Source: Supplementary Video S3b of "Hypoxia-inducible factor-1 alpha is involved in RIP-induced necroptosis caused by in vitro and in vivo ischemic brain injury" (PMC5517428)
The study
The authors deprive mouse hippocampal neuronal HT-22 cells of oxygen and glucose (OGD), then return them to normal oxygen and medium (reoxygenation) to mimic stroke and reperfusion, and test inhibitors of different cell death pathways. A mouse artery occlusion model is used in parallel.

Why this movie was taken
It is one of three treatment movies (zVAD, GSK'872, both together). Here HT-22 cells that had 14 h of OGD are given 10 μM GSK'872, a RIP3 inhibitor used to block necroptosis, from the start of reoxygenation. Label-free digital holographic microscopy, shown as a single tilted 3D view; no fluorescent marker. Colour follows the printed scale from 0.40 μm (black/dark red) through red to 4.05 μm (yellow), which appears to be cell height or thickness. Images every 20 min over about 9 h of reoxygenation; 30 frames, no printed clock. Printed scale bar 215.5 μm in total; because the view is tilted, apparent size may vary with depth.

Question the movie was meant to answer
How do the shape and number of OGD-exposed cells behave over reoxygenation when GSK'872 is present?

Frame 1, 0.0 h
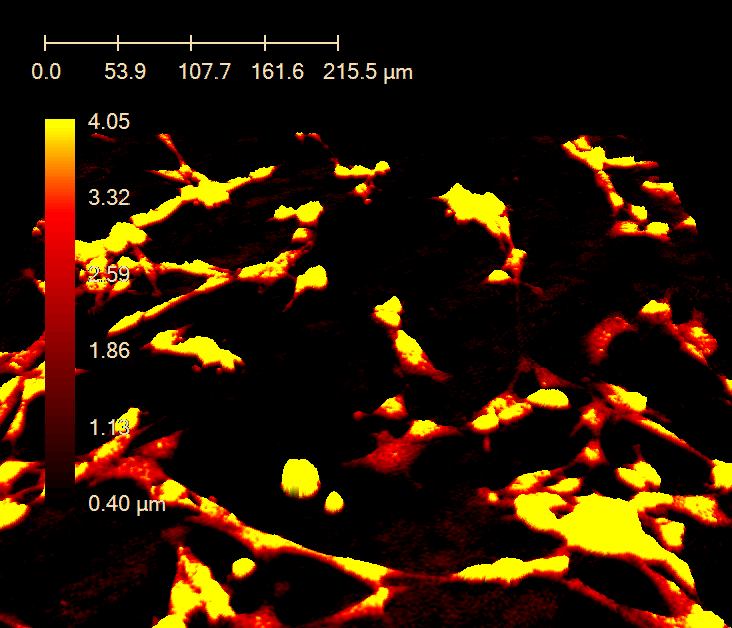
HT-22 cells are an immortalised mouse hippocampal line that divides and grips the dish through adhesions, with actin and microtubules holding out flat bodies and long processes. Fourteen hours without oxygen and glucose starve them of ATP; reoxygenation restores respiration but, in other ischemia models, also brings an oxidative burst and calcium overload. One possible outcome is necroptosis, in which RIP3 phosphorylates MLKL and MLKL permeabilises the plasma membrane. GSK'872 inhibits RIP3 kinase, so the movie asks how cells fare with that route blocked while caspase-dependent apoptosis and other deaths remain open. The drug arrives only now, so it cannot undo injury already done during OGD.

At the start of reoxygenation most cells are still attached and polarised: spindle-shaped and branched cells join through thin processes into strands, and several remain thin and spread. Others are drawn up into thick clumps, including a large mass whose height exceeds the scale, and a few lie isolated, compact and without processes. Those rounded cells could be dying, weakly attached or entering mitosis; one frame cannot say. Thickness is inferred from optical phase, so dense contents can also read as height. The population is thus mixed, probably stressed, but largely structurally intact.

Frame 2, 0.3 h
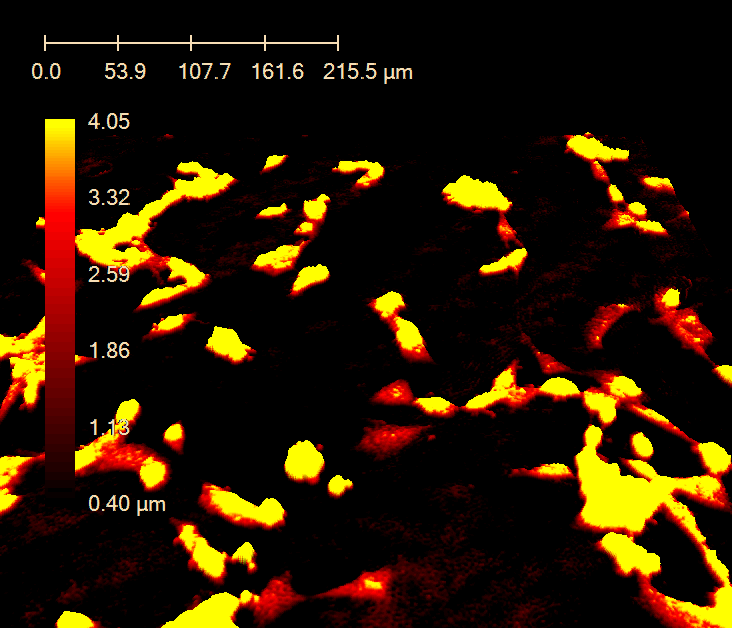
By the second image, nominally 20 minutes into reoxygenation, many cells have pulled in their processes and the network breaks up. The long foreground strand separates into short, thick bodies with bare dish between them, and several spindle cells farther back shorten into compact ones. The large mass changes outline and draws in or loses neighbours; its saturated height hides how many cells it holds. The response is uneven: the crescent-shaped cell and a few other thin cells stay spread, and some strands still connect.

If the interval is right, this is too fast to need new gene expression; actomyosin contraction with weakening adhesions is a likely cause. The trigger may be handling: the field also shifts here, and the zVAD and combined-inhibitor movies show an equally abrupt first step. Cooling, flow or fresh medium could contract cells, as could returning ATP, calcium or oxidants. Compact cells remain optically thick, whereas in neurons studied elsewhere lysis causes a dramatic loss of phase signal (PMC3269420), so this looks more like retraction than widespread lysis. The rounding cannot be credited to, or held against, GSK'872.

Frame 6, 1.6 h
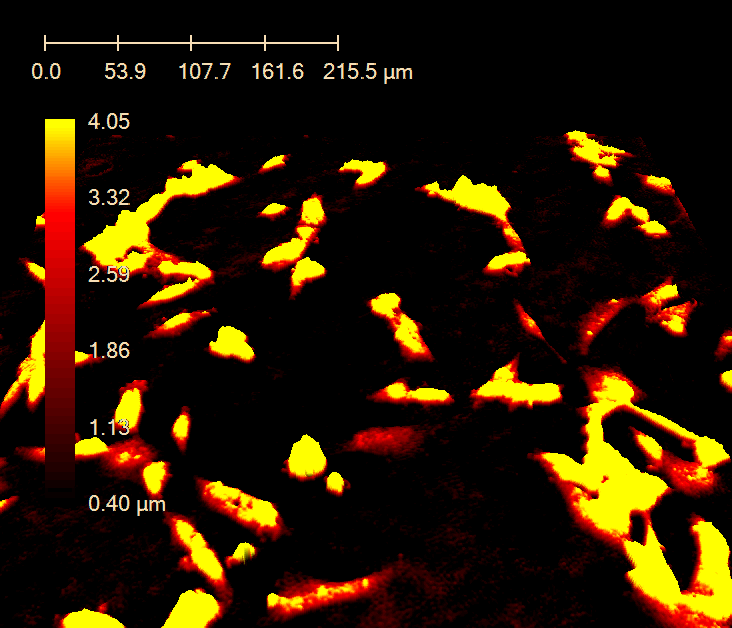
The surviving cells are remodelling their adhesions and contacts, which takes a working cytoskeleton and ATP. Several that looked compact at 0.3 h lengthen again, notably the lumpy foreground cells, now smooth spindles. The large mass loosens from a block into a branched cluster with a thinner margin, joining the cells above and below it and apparently the small spindle beside it. This supports the earlier reading of retraction rather than lysis, and shows that the rounding was partly reversible.

Contacts are also lost. The mid-field strand, still largely continuous until about 0.9 h, then parts into two thick groups, so network break-up was less complete at 0.3 h than I implied. The broad, thin foreground cell narrows into a spindle, probably by releasing adhesions as actomyosin contracts. The isolated round cell stays thick and without processes, its fate unclear.

I see no clear wave of collapse or loss. Without an untreated comparison, this cannot be credited to RIP3 inhibition.

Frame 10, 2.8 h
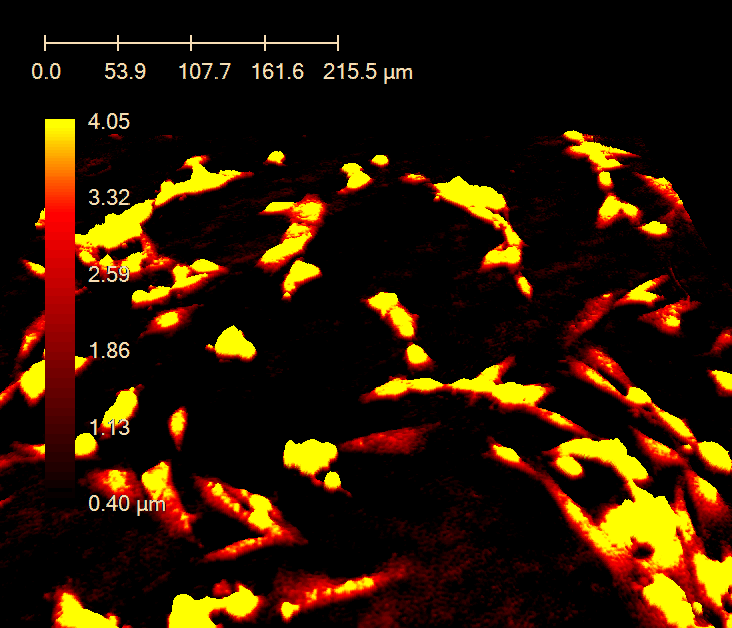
The cells are migrating apart and reconnecting, which requires working actin turnover, adhesions and ATP. The large mass opens stepwise: its arm detaches from the cell above by 1.9 h, and a spindle, probably that arm's cell, then trails from the mid-field strand. By 2.5 h a gap separates a thick arc from the remaining core, with thinner spindles along its edge. The mass was therefore at least partly living, separable cells. The thick cell above it flattens, then resolves into two parallel spindles, either overlapping cells sliding apart or daughters of an unseen division.

A small foreground cell that has been round since 0.0 h elongates by 1.9 h and is a long, thin spindle by 2.8 h, so being rounded at the end of OGD need not mean death. Behind the mid-field strand, whose two groups rejoin by about 2.2 h, a slender cell crawls back toward the far clump and draws in its long process. A pair of thick cells nearby sheds a third compact body.

The isolated cell turns from a dome into a broad, lobed shape, and its thin neighbour extends a tip to it. Nothing here isolates GSK'872's effect.

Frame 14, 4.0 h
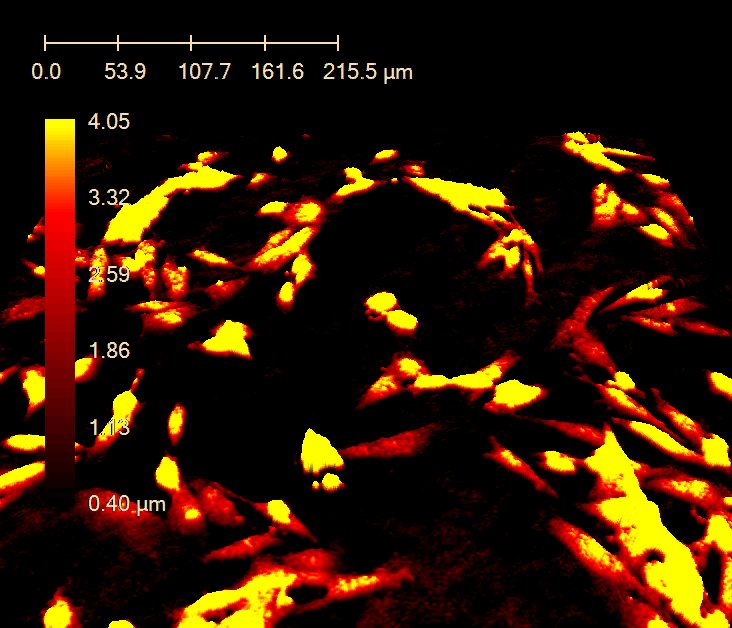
The cells keep spreading and rearranging, which argues that most retain an intact membrane, ATP and a working cytoskeleton about 4 h into reoxygenation. Near the far left clump, crowded bodies resolve into separate thin cells, and one low, elongated cell beside the large foreground mass broadens by 3.7 h, then becomes a spindle. The mass itself does not simply disperse: its arc and core close into a thick ridge, while a compact cell separates from the arc's end and the flanking spindles part.

Behind the mid-field strand, the two thick cells that were distinct until 2.8 h press into one smooth ovoid by 3.4 h and show as two similar bodies again by 4.0 h. This is most simply two cells closing up and parting; saturated height would hide the boundary between them, so it is not good evidence for mitosis.

The isolated cell narrows and peaks, though such steep peaks come partly from failing phase reconstruction. The small round body beside it, about 13 µm across on the printed scale, has been there since 0.0 h and keeps its size while tiny buds come and go on it. It is therefore not a fresh fragment, and overt lysis is not evident.

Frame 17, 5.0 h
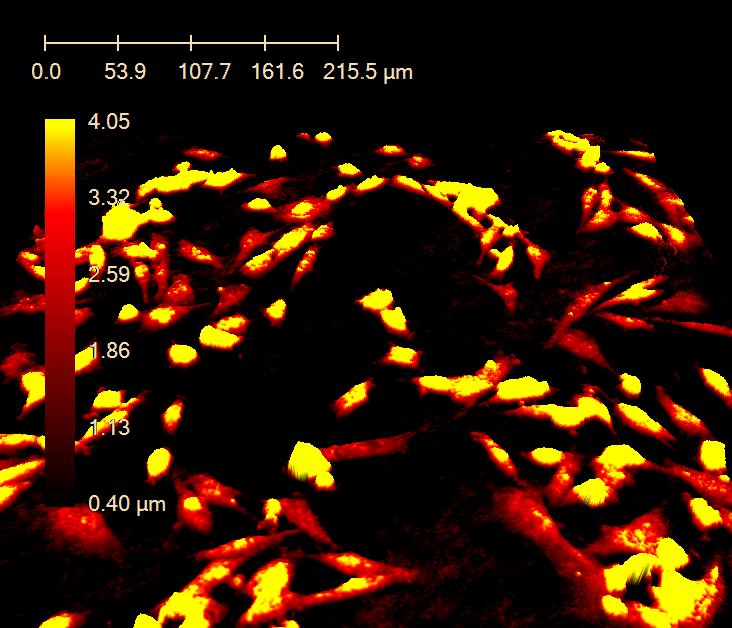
The cells in the large clumps are now pulling apart, which needs adhesion turnover, actomyosin force and ATP. The foreground ridge narrows by 4.3 h, gaps cut through it by 4.7 h, and by 5.0 h it is separate cells plus a remaining thick cluster around a dark gap, so its closure at 4.0 h was temporary. Its flanking spindle spreads a broad, thin end into open dish, probably an actin-driven lamella. The far-left clump also splits, and a cell at the mid-field strand's near end rounds and leaves it.

The paired cells behind the strand stay together and taper slightly, with the third compact body below them, as neighbours loosening contact would. The thick triangular mass toward the left becomes bilobed by 4.3 h, then releases a third, thinner cell by 4.7 h; by 5.0 h the other two have parted. One body yielding three without rounding first points to a small clump of cells coming apart rather than a division.

The small sphere now abuts the isolated cell, which stays thick and shows no recovery. Widespread lysis remains absent, but RIP3's contribution is unresolved.

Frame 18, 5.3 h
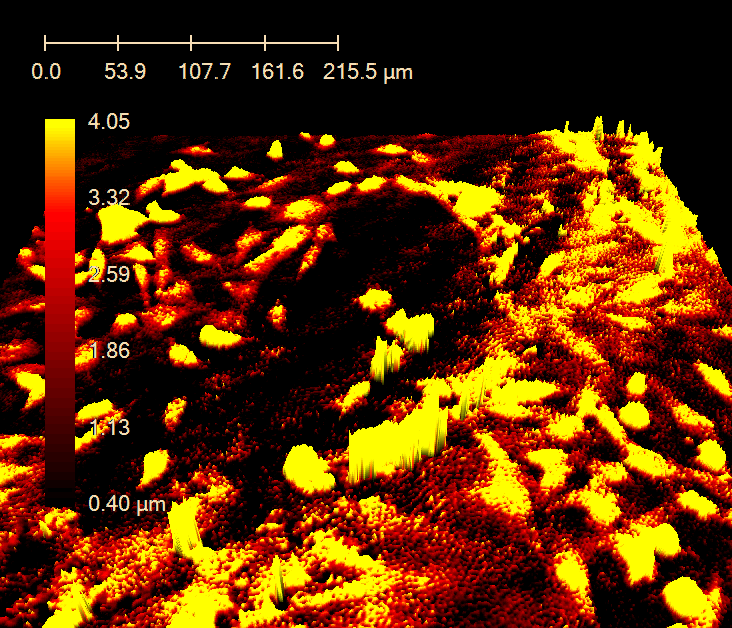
The left and far-left cells keep much the same positions and outlines, so the population probably goes on with slow remodelling and shows no sudden collapse. The apparent thickening elsewhere is not credible cell swelling: bare dish rises along with the cells, and steep-walled blocks appear where thin processes or empty dish lay, as expected from failed phase reconstruction. Oncotic swelling would be confined to cells, not the substrate between them, and in neurons studied elsewhere it lowers the phase signal by diluting the contents (PMC3269420).

Some foreground rearrangement still looks real. The cluster around the dark gap has opened further, leaving a compact body apart from a thicker pair, consistent with continued loss of contacts. The isolated cell stays thick and its small companion blends into its outline, which this image is too poor to read as fusion. The paired cells and the broad lamella cannot be followed reliably, so neither division, retraction nor death should be inferred there. This interval adds nothing about RIP3's contribution.

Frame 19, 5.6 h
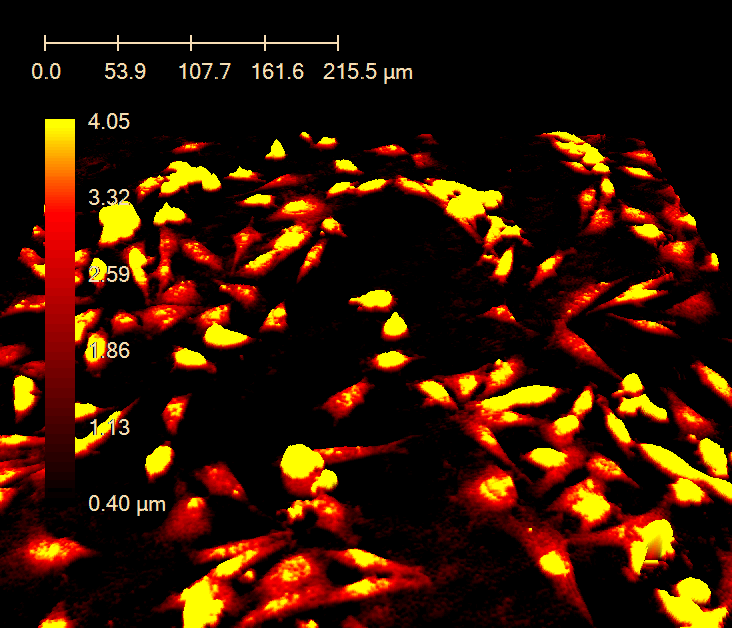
The cells are still mostly attached and polarised, so the apparent height jump at 5.3 h was a reconstruction failure rather than swelling. With the dish reading flat again, thin margins and long processes reappear around thicker cell bodies, and the mid-field cells fan out from shared contacts. Maintaining these shapes probably requires adhesions, an organised cytoskeleton and ATP; widespread lysis would instead leave many cells collapsed or low in phase signal.

The pair behind the mid-field strand and the third compact body below it now stand apart in a row with short tapered ends, as separating neighbours that have not yet respread. A foreground cell keeps a broad, thin skirt, consistent with the lamella surviving.

Recovery remains uneven. The isolated cell is still thick, its small round companion distinct again, so their apparent merging was unreliable. The slender process at its side is the thin neighbouring cell that reached it by 2.8 h, not an outgrowth of its own. Toward the right, a smooth round cell becomes lobed, which could mean respreading, division or blebbing. RIP3's contribution remains unresolved.

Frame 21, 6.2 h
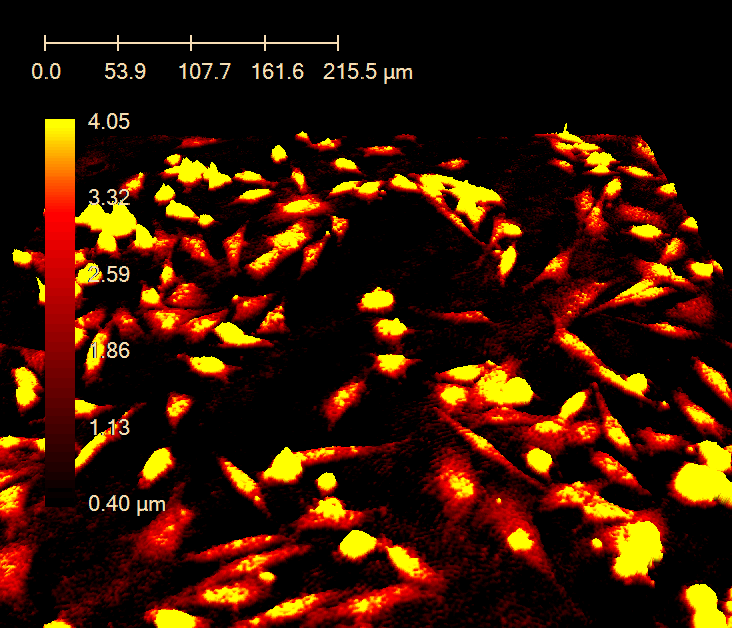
Individual cells are rounding up while their neighbours spread, so adhesion release and actomyosin contraction act cell by cell. In the foreground, a thin, textured cell shortens to an ovoid by 5.9 h and is a thick, smooth, round body by 6.2 h; a thick mid-field spindle also retracts into a lobe against its neighbour. Mitotic rounding is plausible, but I see no cleavage, and early apoptotic retraction would look similar.

Other cells do the reverse. A small cell behind the mid-field strand extends long, thin processes by 5.9 h, as actin and microtubule growth would allow. The lobed cell toward the right separates, and one part appears to move off and flatten, which favours parting or dividing cells over blebbing.

The isolated cell shrinks in outline but stays thick, and the slender extension at its side is still the thin neighbour, so there is no sign that it respreads. Its small companion now stands clear as a smooth sphere of unchanged size, a rounded cell or remnant that has not recovered since 0.0 h. The three compact cells behind the strand also remain unspread. RIP3's role remains untested.

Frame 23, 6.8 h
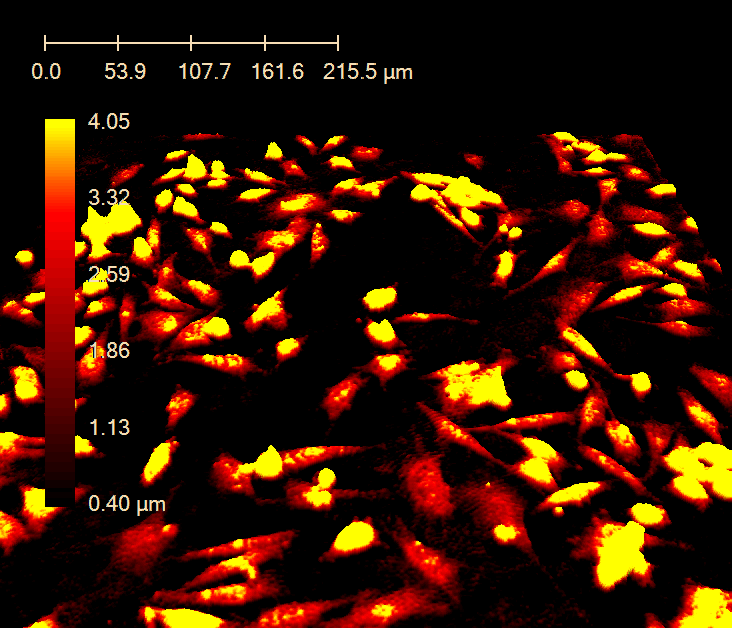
The cells keep trading contacts and changing shape one by one, so adhesion turnover and actomyosin force persist in most of them nearly 7 h into reoxygenation. Near the large foreground mass, a continuous textured strand parts by 6.5 h into a thick spindle and a compact cell, which then rounds. Two foreground cells nearby do the opposite, flattening as their thick centres thin out, probably by spreading; their retained outlines argue against collapse.

A smooth round cell between them and the mid-field cluster gains a tapered end, then two thick bodies lie there by 6.8 h. A textured neighbour was already close by at 6.5 h and could have slid alongside, so cytokinesis is only possible. Another rounded foreground cell has become a broad ovoid without cleaving, so its fate is open. Toward the left, among flat cells, a spindle draws in by 6.5 h and is a smooth sphere by 6.8 h, as a cell entering mitosis would be.

The isolated cell stays thick between the thin neighbour on one side and a spreading cell that now touches it on the other. Its small companion sphere abuts a different cell. I see no widespread loss of cells; RIP3's role remains unresolved.

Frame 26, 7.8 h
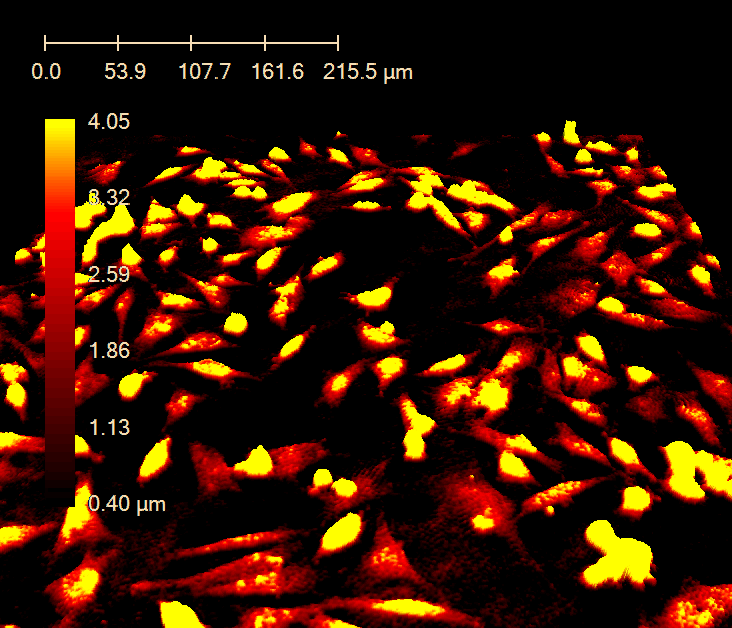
At least one cell divides and its daughters respread, which needs an intact membrane, ATP and a working spindle and contractile ring. Toward the left, the sphere formed by 6.8 h is two equal small spheres at 7.1 h; by 7.4 h they taper, and by 7.8 h they are two separate low spindles. Contraction, symmetric splitting and flattening within about an hour make mitosis the best reading.

Elsewhere cells rearrange one by one. By 7.1 h the mid-field cluster's thick block has opened into a spindle, textured cells and a smaller core; these lengthen or flatten by 7.8 h, as separable, living cells would. A broad, thin cell nearby does the reverse: it narrows into a thick spindle by 7.1 h, and by 7.4 h its place is empty beside a bulb with a stalk, which becomes lobed. It probably retracted against the compact cell behind it, though detachment or early apoptosis is possible. The large foreground mass also loses its thin fringe and becomes lobed.

The foreground ovoid tapers at both ends and has not cleaved, so its fate is open. The isolated cell stays thick while the thin cell beside it broadens. RIP3's contribution remains unresolved.

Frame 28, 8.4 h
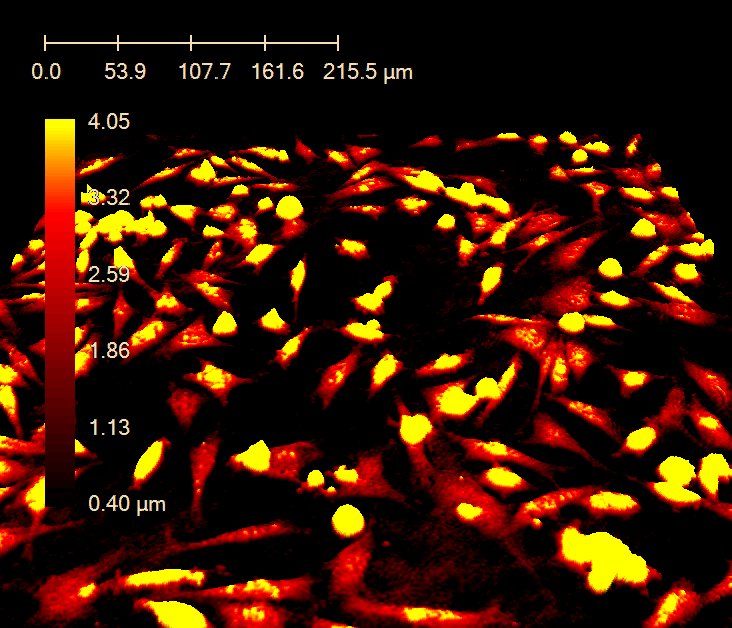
Rounding and respreading now run side by side, with more smooth, round, thick cells standing at once than at 7.8 h, scattered singly through the left and mid-field. Isolated rounding amid neighbours that stay spread fits cells entering mitosis as well as cells in trouble. The foreground ovoid, still tapered at 8.1 h, becomes a smooth sphere within 20 minutes but has not cleaved. A mid-field spindle rounds by 8.1 h and stays round. The lobed bulb consolidates into one round body, which argues against fragmentation there. Textured cells in the mid-field cluster thicken into two adjoining bodies.

The small sphere that has stood since 0.0 h has a few tiny bodies around it by 8.4 h while its own size is unchanged; similar buds have come and gone since 0.3 h, so this is weak evidence for apoptotic fragmentation. GSK'872 leaves caspases available, and in other work it can itself raise apoptosis (PMC6148246), so apoptosis of single cells cannot be excluded.

Conversely, the compact cell near the large mass flattens and elongates into a spindle, probably through renewed adhesion and actin-driven spreading. Most cells remain attached, without widespread lysis.

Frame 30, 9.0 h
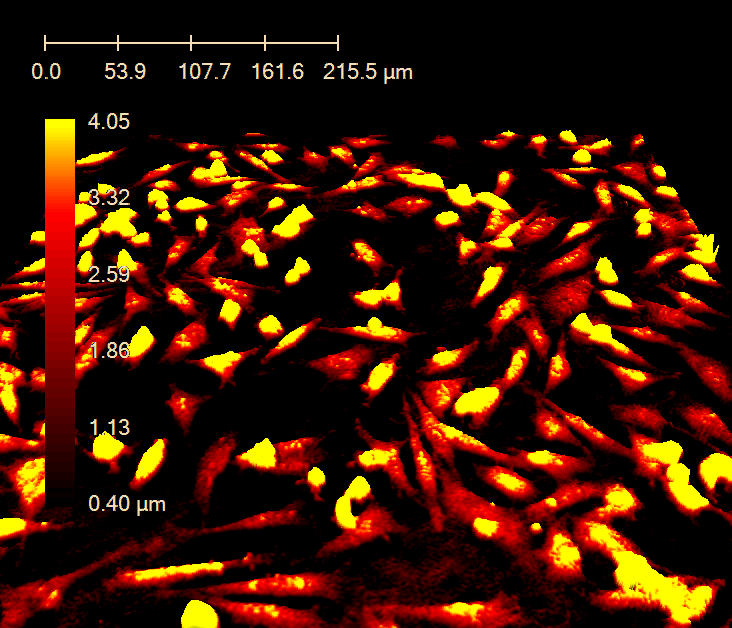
Several cells are probably dividing. The smooth foreground sphere splits into two similar-sized bodies by 8.7 h, which lie as paired crescents joined at one end by 9.0 h; rounding followed by symmetric cleavage makes cytokinesis very probable. Farther back, at least four more smooth spheres seen at 8.7 h are waisted into two lobes at 9.0 h with little change in total size. Two of them stand on nearly bare dish, where no neighbour could have slid in, so overlap does not easily explain them, though their separation is not yet seen.

Other cells respread: the rounded former bulb becomes a bent spindle by 8.7 h, then a long, thin one, probably through renewed adhesion and actin-driven extension. The large mass opens again, releasing a cell with a thin margin. The small sphere and the thick isolated cell remain unspread, neither scattering nor recovering, so a few cells still look damaged or inert.

Nine hours into reoxygenation, most cells remain attached and motile, without visible mass lysis. This is compatible with survival under GSK'872, but cells also spread out in the untreated and zVAD reoxygenation movies, so the behaviour alone does not show that RIP3 inhibition is responsible.

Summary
HT-22 cells hold their shape by balancing adhesion to dish and neighbours against actomyosin tension, which requires ATP. At 0.0 h, after OGD, they form strands and thick clumps with bare dish between. By 0.3 h many retract and the network breaks, a step shared with the zVAD and combined movies and accompanied by a field shift, so handling may have triggered it. Several re-lengthen by 1.6 h, and a cell round since 0.0 h becomes a spindle by 2.8 h. From 1.6 to 5.0 h clumps open stepwise into separable, motile cells, while some contacts re-form. The apparent thickening at 5.3 h was failed reconstruction, not swelling. From 5.6 to 8.4 h cells round and respread one by one. A cell toward the left rounds at 6.8 h, splits at 7.1 h and yields two spindles by 7.8 h; a foreground sphere splits at 8.7 h, and at least four more spheres are bilobed at 9.0 h. An isolated thick cell and a small sphere beside it never respread. These behaviours imply working membranes, metabolism and cytoskeleton in most cells.

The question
With GSK'872 present, OGD-exposed cells change from a clumped network into mostly separate, elongated or spread cells, with a minority compact. The projected covered area rises from about 19% at 0.3 h to 30% at 9.0 h, more objects become distinguishable, and I see no mass rounding or lysis. The movie answers the shape question well and the number question partly: clumps saturate the height scale, the tilted view hides cells, and dispersal, division and cells entering the field all add to the count. Nor is the behaviour specific to this drug. By the same measure cover rises from about 20 to 31% with zVAD and 19 to 36% with both inhibitors, and untreated cells in the separate 12 h reoxygenation movie also flatten and spread (14 to 22%), though they start more compact and scales differ. One field per condition cannot rank the treatments; replicates and a death marker are needed.

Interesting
1. *Divisions after OGD.* A complete rounding, splitting and respreading sequence at 6.5 to 7.8 h, another split at 8.7 h and several bilobed spheres at 9.0 h could mean that cells paused by OGD re-enter mitosis together. Two divisions are very probable; a synchronised wave is a guess. Similar rounding and splitting appear with both inhibitors. Test with H2B-GFP tracking, EdU and phospho-histone H3, with and without OGD and drug.

2. *Fast, reversible retraction.* Rounding by 0.3 h and re-lengthening by 1.6 h could reflect a handling response or a calcium, oxidant or ATP-driven contraction rather than commitment to death. The retraction is clear, its cause unknown, and its presence in all three inhibitor movies argues against a GSK'872-specific effect. Test with a medium-change control, calcium and ROS imaging, and ROCK inhibition or antioxidants.

3. *Clumps as living reservoirs.* Thick masses release motile cells (2.8 to 5.0 h, again at 9.0 h), so clumping may be a reversible stress state with stronger cell-cell than cell-dish adhesion. Dispersal is fairly certain, the adhesion switch speculative. Test by imaging N-cadherin and paxillin while labelling nuclei and membrane-impermeant death dye, which would also show whether the few cells that stay round for 9 h are dead.

